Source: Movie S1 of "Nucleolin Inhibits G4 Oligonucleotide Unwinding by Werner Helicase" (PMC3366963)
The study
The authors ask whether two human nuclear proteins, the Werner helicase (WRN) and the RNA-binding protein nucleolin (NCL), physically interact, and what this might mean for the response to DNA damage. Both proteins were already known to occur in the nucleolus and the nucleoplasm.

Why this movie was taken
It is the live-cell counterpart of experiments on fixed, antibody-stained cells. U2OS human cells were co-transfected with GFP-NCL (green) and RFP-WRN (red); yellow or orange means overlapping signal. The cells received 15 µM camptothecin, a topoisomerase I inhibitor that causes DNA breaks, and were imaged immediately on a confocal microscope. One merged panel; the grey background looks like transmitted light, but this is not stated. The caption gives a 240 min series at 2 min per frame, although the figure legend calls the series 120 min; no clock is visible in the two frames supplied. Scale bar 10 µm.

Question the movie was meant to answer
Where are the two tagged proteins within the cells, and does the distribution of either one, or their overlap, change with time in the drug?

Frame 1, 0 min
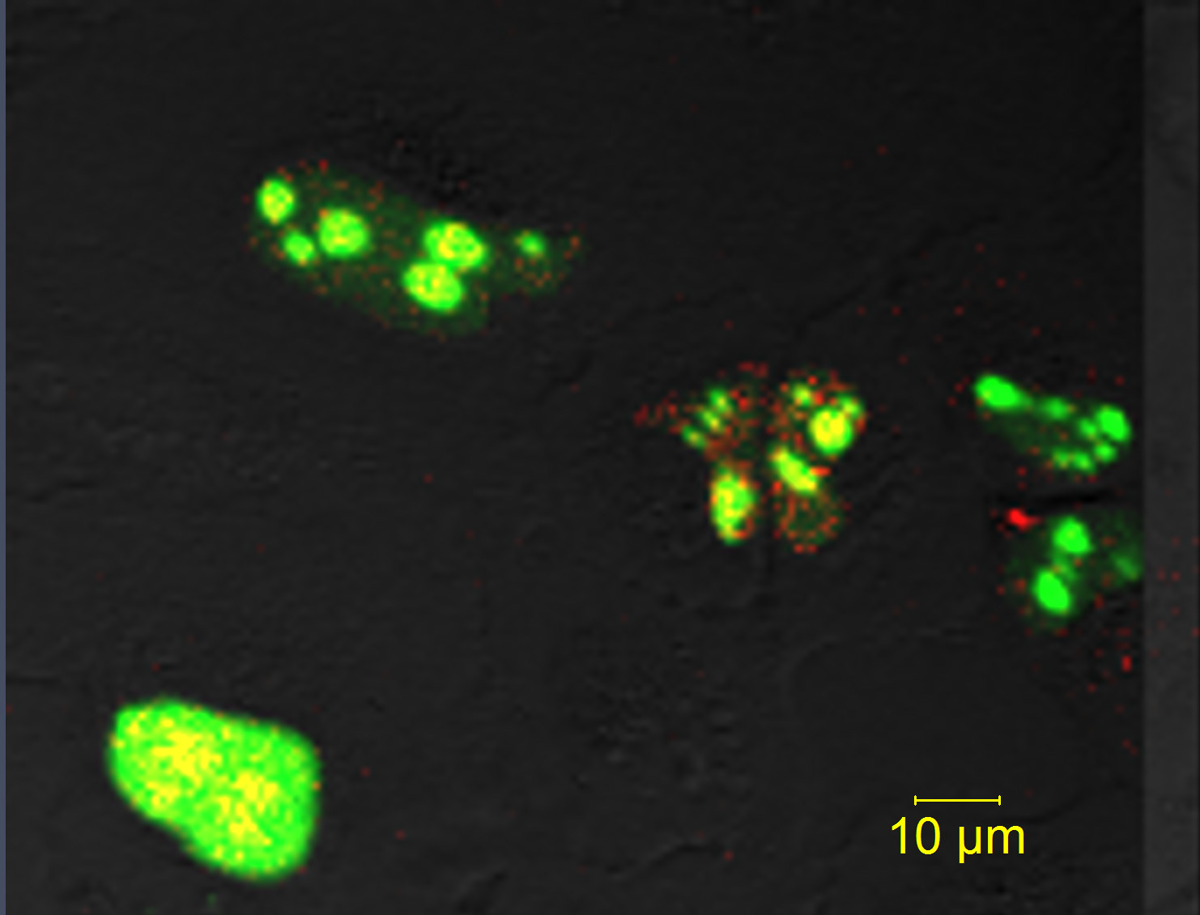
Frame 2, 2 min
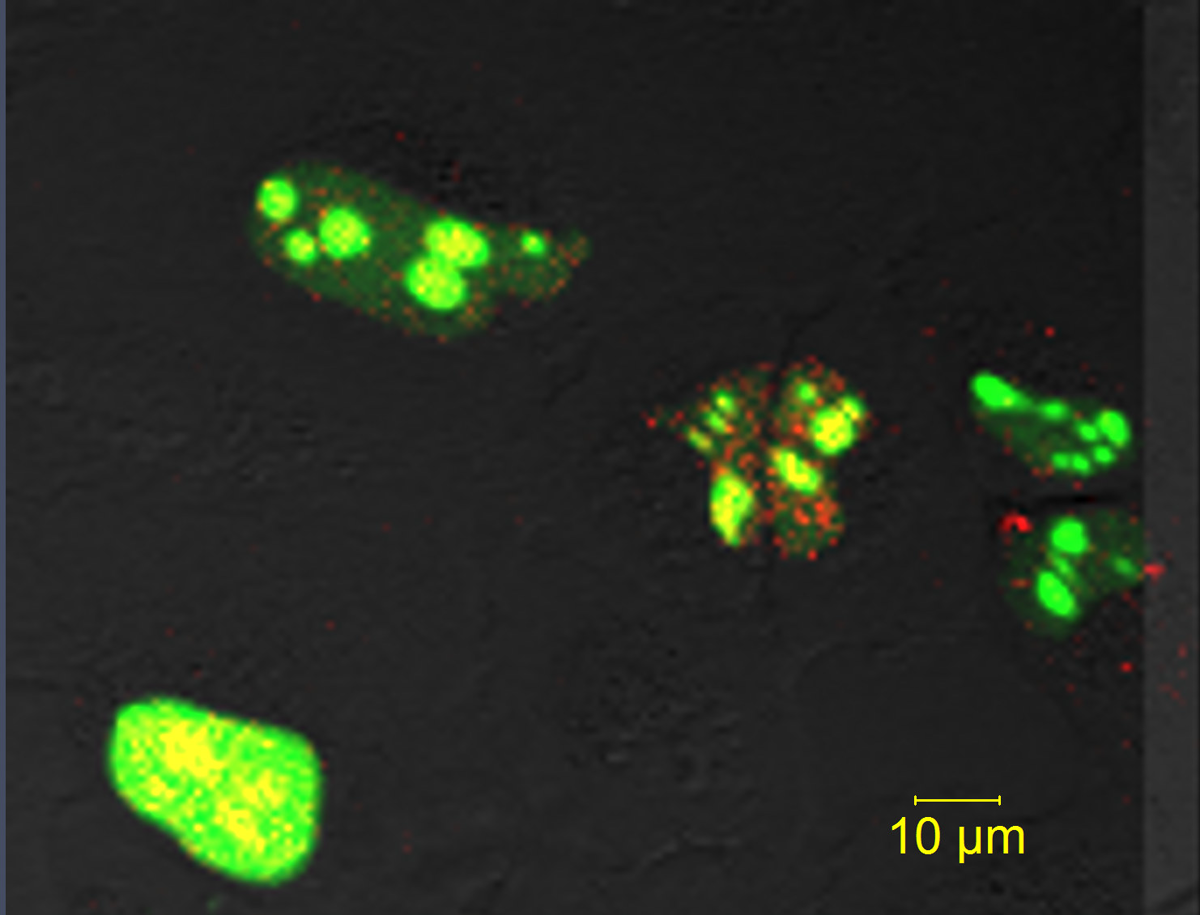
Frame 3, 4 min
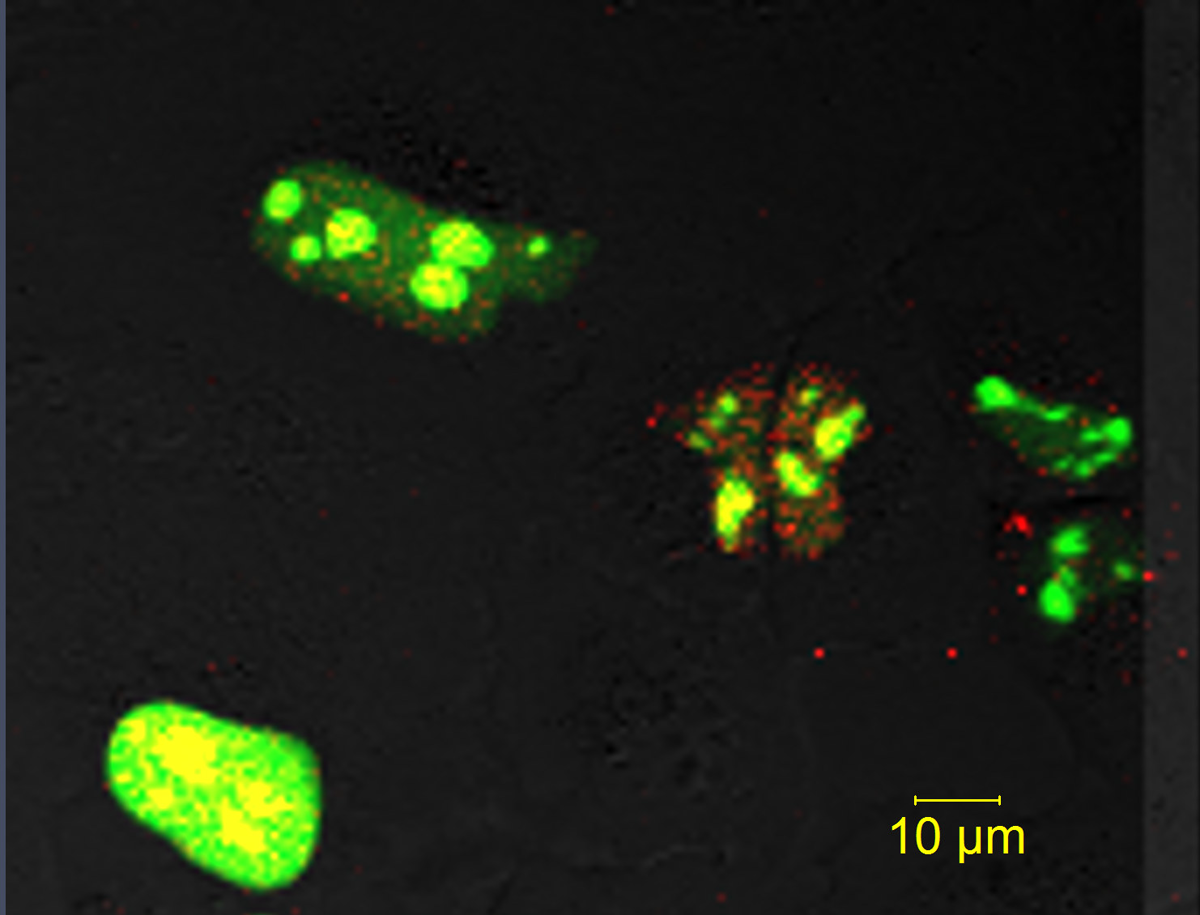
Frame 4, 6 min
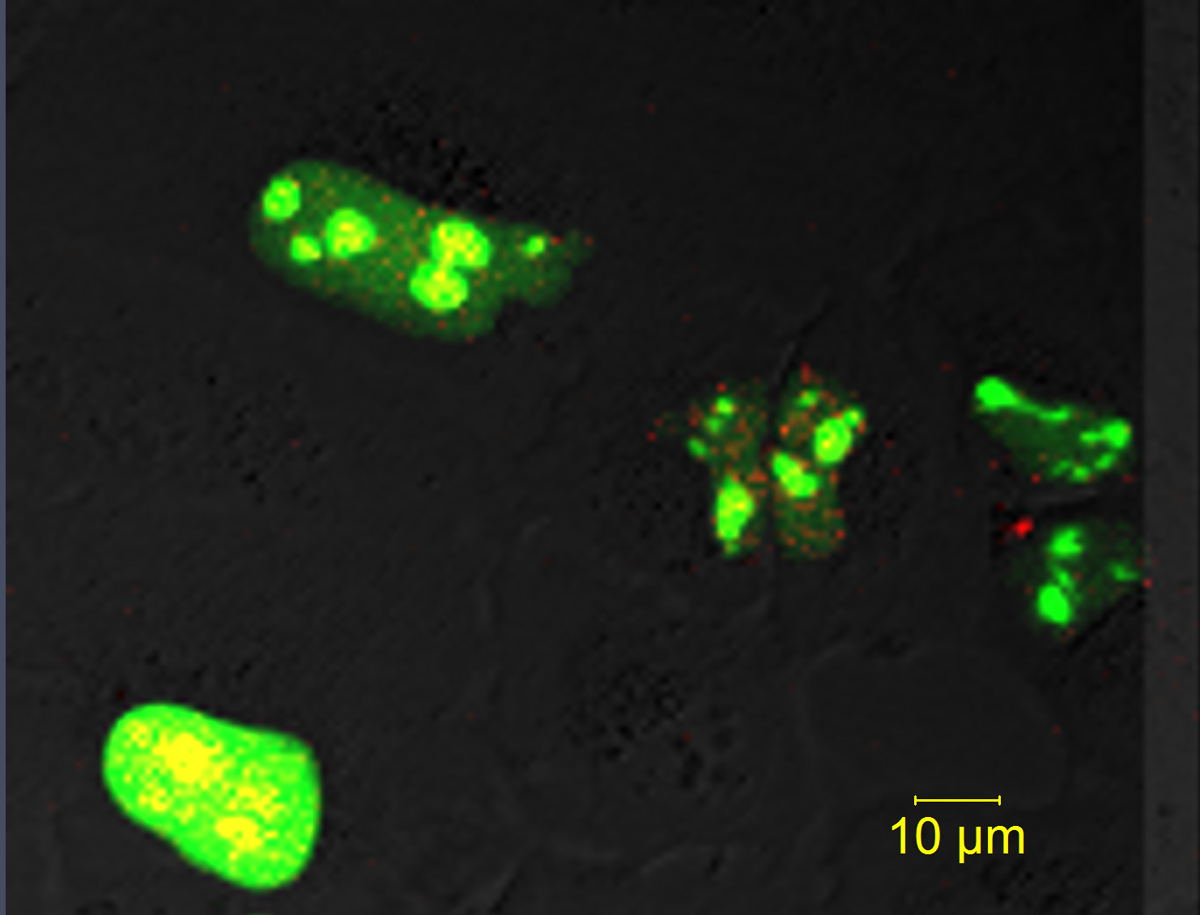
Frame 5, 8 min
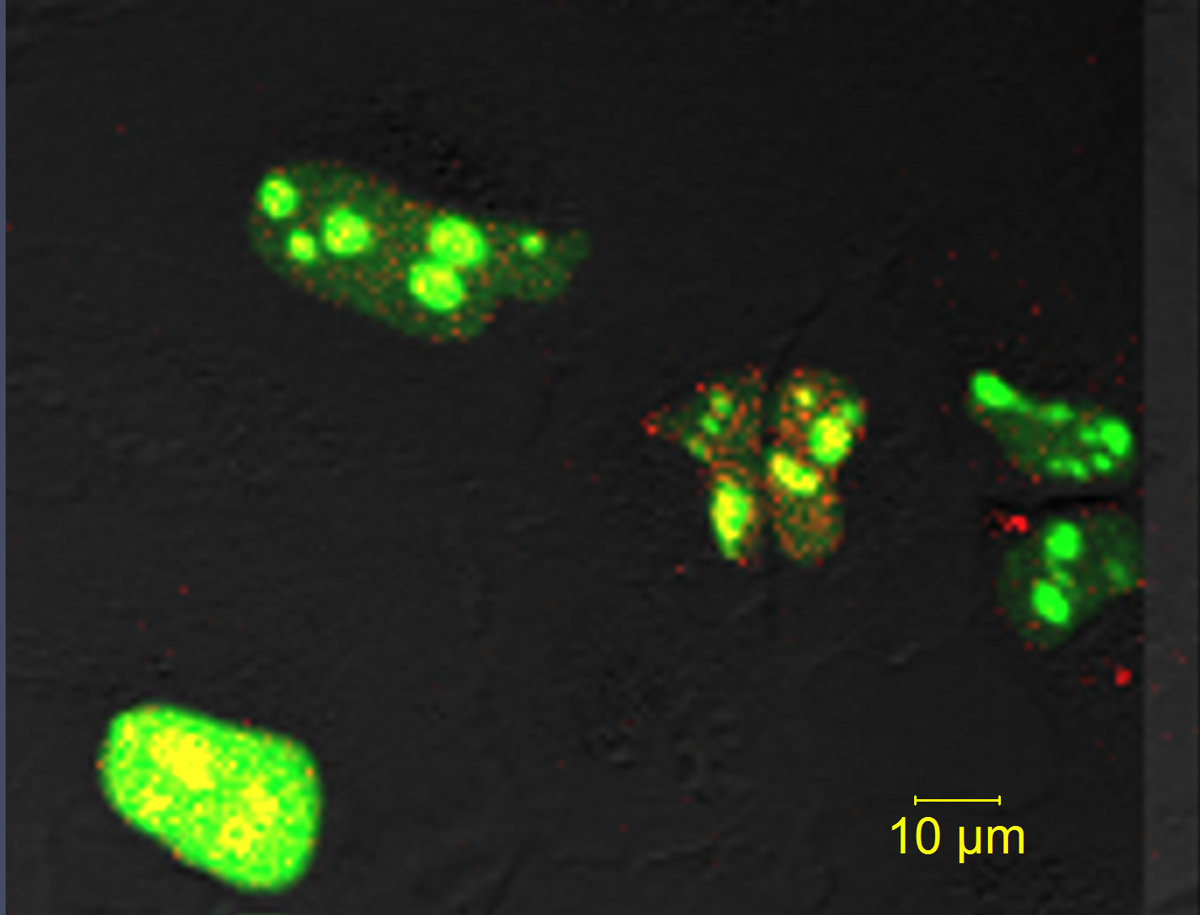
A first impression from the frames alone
WRN leaves nucleoli gradually and without an obvious lag, faster than the published timing. RFP-WRN overlap with the nucleolin bodies fades through the first 12-48 min while nucleoplasmic grains increase. By my earlier readings, half the excess is gone in about 13-16 min and each nucleus keeps about the same total signal, which favours relocation over bleaching. The notes cite about 60 min for YFP-WRN in U2OS. Similar kinetics in three nuclei suggest a signal that does not depend on cell-cycle phase, such as loss of rRNA transcription, rather than only broken replication forks. The caption and legend disagree on duration (240 or 120 min), so the true rate could be twice as fast.

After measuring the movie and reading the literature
Werner helicase leaves nucleoli within about 20 minutes
In living human cells given a DNA-breaking drug, a tagged repair protein left the nucleoli of all three measured nuclei, half of it in roughly 10-30 minutes; the paper already shows the event without a rate, and the movie cannot say what triggers it.

What triggers the movement cannot be tested here: there is no vehicle movie, pre-drug frame, cell-cycle marker or Pol I inhibitor. What can be seen is that RFP-tagged Werner helicase leaves the nucleoli in 3 of 3 named nuclei. Bright red patches dissolve into even grain while nucleolin bodies persist. The nucleolus-to-nucleoplasm ratio falls from 6.63, 3.03 and 2.50 to 1.04, 0.75 and 0.76.

The rate depends on the measure. Exponential fits give 11-20 min, direct 50% crossings 18-28 min. The first reader's 13-16 min lies within this range.

This is movement rather than bleaching: total red rises 7-14% by frames 21-45, with or without nuclear masks. GFP leakage is excluded by right-hand nucleoli that are bright green and almost without red. Focus slips raise the nucleolar ratio in 13 of 15 comparisons, so they do not imitate the loss.

Several measurements go against a neat account. The gain outside nucleoli exceeds the loss from them in 3 of 3 nuclei, and the mean nucleoplasmic level in the left pair nucleus hardly changes, from 48 to 52. Outlines grow, so the plane or threshold contributes. The claimed absence of a lag does not hold generally: after correction for autocorrelation, a delay is favoured in 2 of 4 nuclei, but the left pair nucleus owes its delay to the first three frames. The bright nucleus reaches half only at 24-36 min, is partly saturated, and gains total red. Similar timing across cell-cycle phases is therefore not shown; phase is unknown in 4 of 4, and the pair may be sisters.

The clock is probably right. The caption states 2 min per frame, and by eye Fig. 4A's 30 and 120 min panels match frames near 16 and 61.

The source paper reports the event from this very movie, with most WRN out within 30 min, and shows a second field at 44 min. A later U2OS study gives about 60 min, so 'faster than published' fails against the source itself. On the trigger, CX-5461 reduces nucleolar WRN, yet HERC2 loss does so without lowering pre-rRNA, the authors argue against a transcription effect, and WRN also leaves after mitomycin C and bleomycin. Only a rough rate and its variation between a few nuclei are added.

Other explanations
Photobleaching. Against: total red rises 7-14% by frames 21-45. About 3%.

Focus or section change. For: slips about every 7 frames, 3-frame alternation of area, growing outlines, mass balance not met. Against: slips raise rather than lower the ratio in 13 of 15 comparisons; the loss is one-way. About 5% as main cause; it does bias the rates.

Light or handling rather than drug. No vehicle movie. Fixed CPT-treated cells also lose nucleolar WRN. About 10%.

Trigger: loss of rRNA transcription. For: the Pol I inhibitor CX-5461 reduces nucleolar WRN. Against: the same paper finds HERC2 loss displaces WRN without suppressing pre-rRNA; the source argues from actinomycin D that this is not a transcription effect, though without WRN data in that drug. About 45%.

Trigger: fork breakage or general damage signalling. For: WRN leaves after mitomycin C, bleomycin and others. Cell-cycle stage is unknown in 4 of 4 nuclei and the pair may be sisters (inference), so the argument for phase independence has no test here. About 45%.

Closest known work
Nearest: PMC3366963 (the source; opened). Same cells, same event, within 30 min. Left as new: only a half-time range and the unequal lag, from 3 nuclei plus 1.

PMC4924640 (opened): live U2OS, YFP-WRN, 10 uM CPT, relocated at about 60 min. Different dose and stable line; sampling interval unknown. It postdates the source, so 'faster than published' fails against the source's own 30 min.

PMC6624289 (opened): CPT releases WRN from HeLa nucleoli independently of PARP1; immunofluorescence, no live rate found.

PMC7801386 (opened): CX-5461 reduces nucleolar WRN; HERC2 acts without lowering pre-rRNA. No CPT kinetics found.

PMC11347172 (opened): live nucleolar shuttling assay, PARP1.

PMC5928194 (opened): actinomycin D releases TARG1 in live U2OS.

PMC3927811 (opened): WRN leaves nucleoli on stress; return after etoposide.

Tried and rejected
- Bleaching and GFP leakage: rejected.
- Focus slips as the cause of loss: rejected as main cause; 13 of 15 go the other way, 2 of 15 do not.
- Strict mass balance: failed, 3 of 3 gain more outside than the nucleoli lose.
- Common lag: failed; pair right none, elongated depends on measure, pair left depends on frames 1-3.
- Common rate in all nuclei: failed for the bright one, with 7-8% of its red pixels saturated.
- Marker-free patchiness in the three nuclei: half-times 8-13 min with best lags 10-12 min, noisy, not used for rates.
- Relative-threshold masks: alternated with focus, replaced by a fixed threshold.
- Order of WRN against nucleolin: half-times overlap and nucleolar GFP is saturated; no claim.
- Return of WRN by 234 min: not seen.

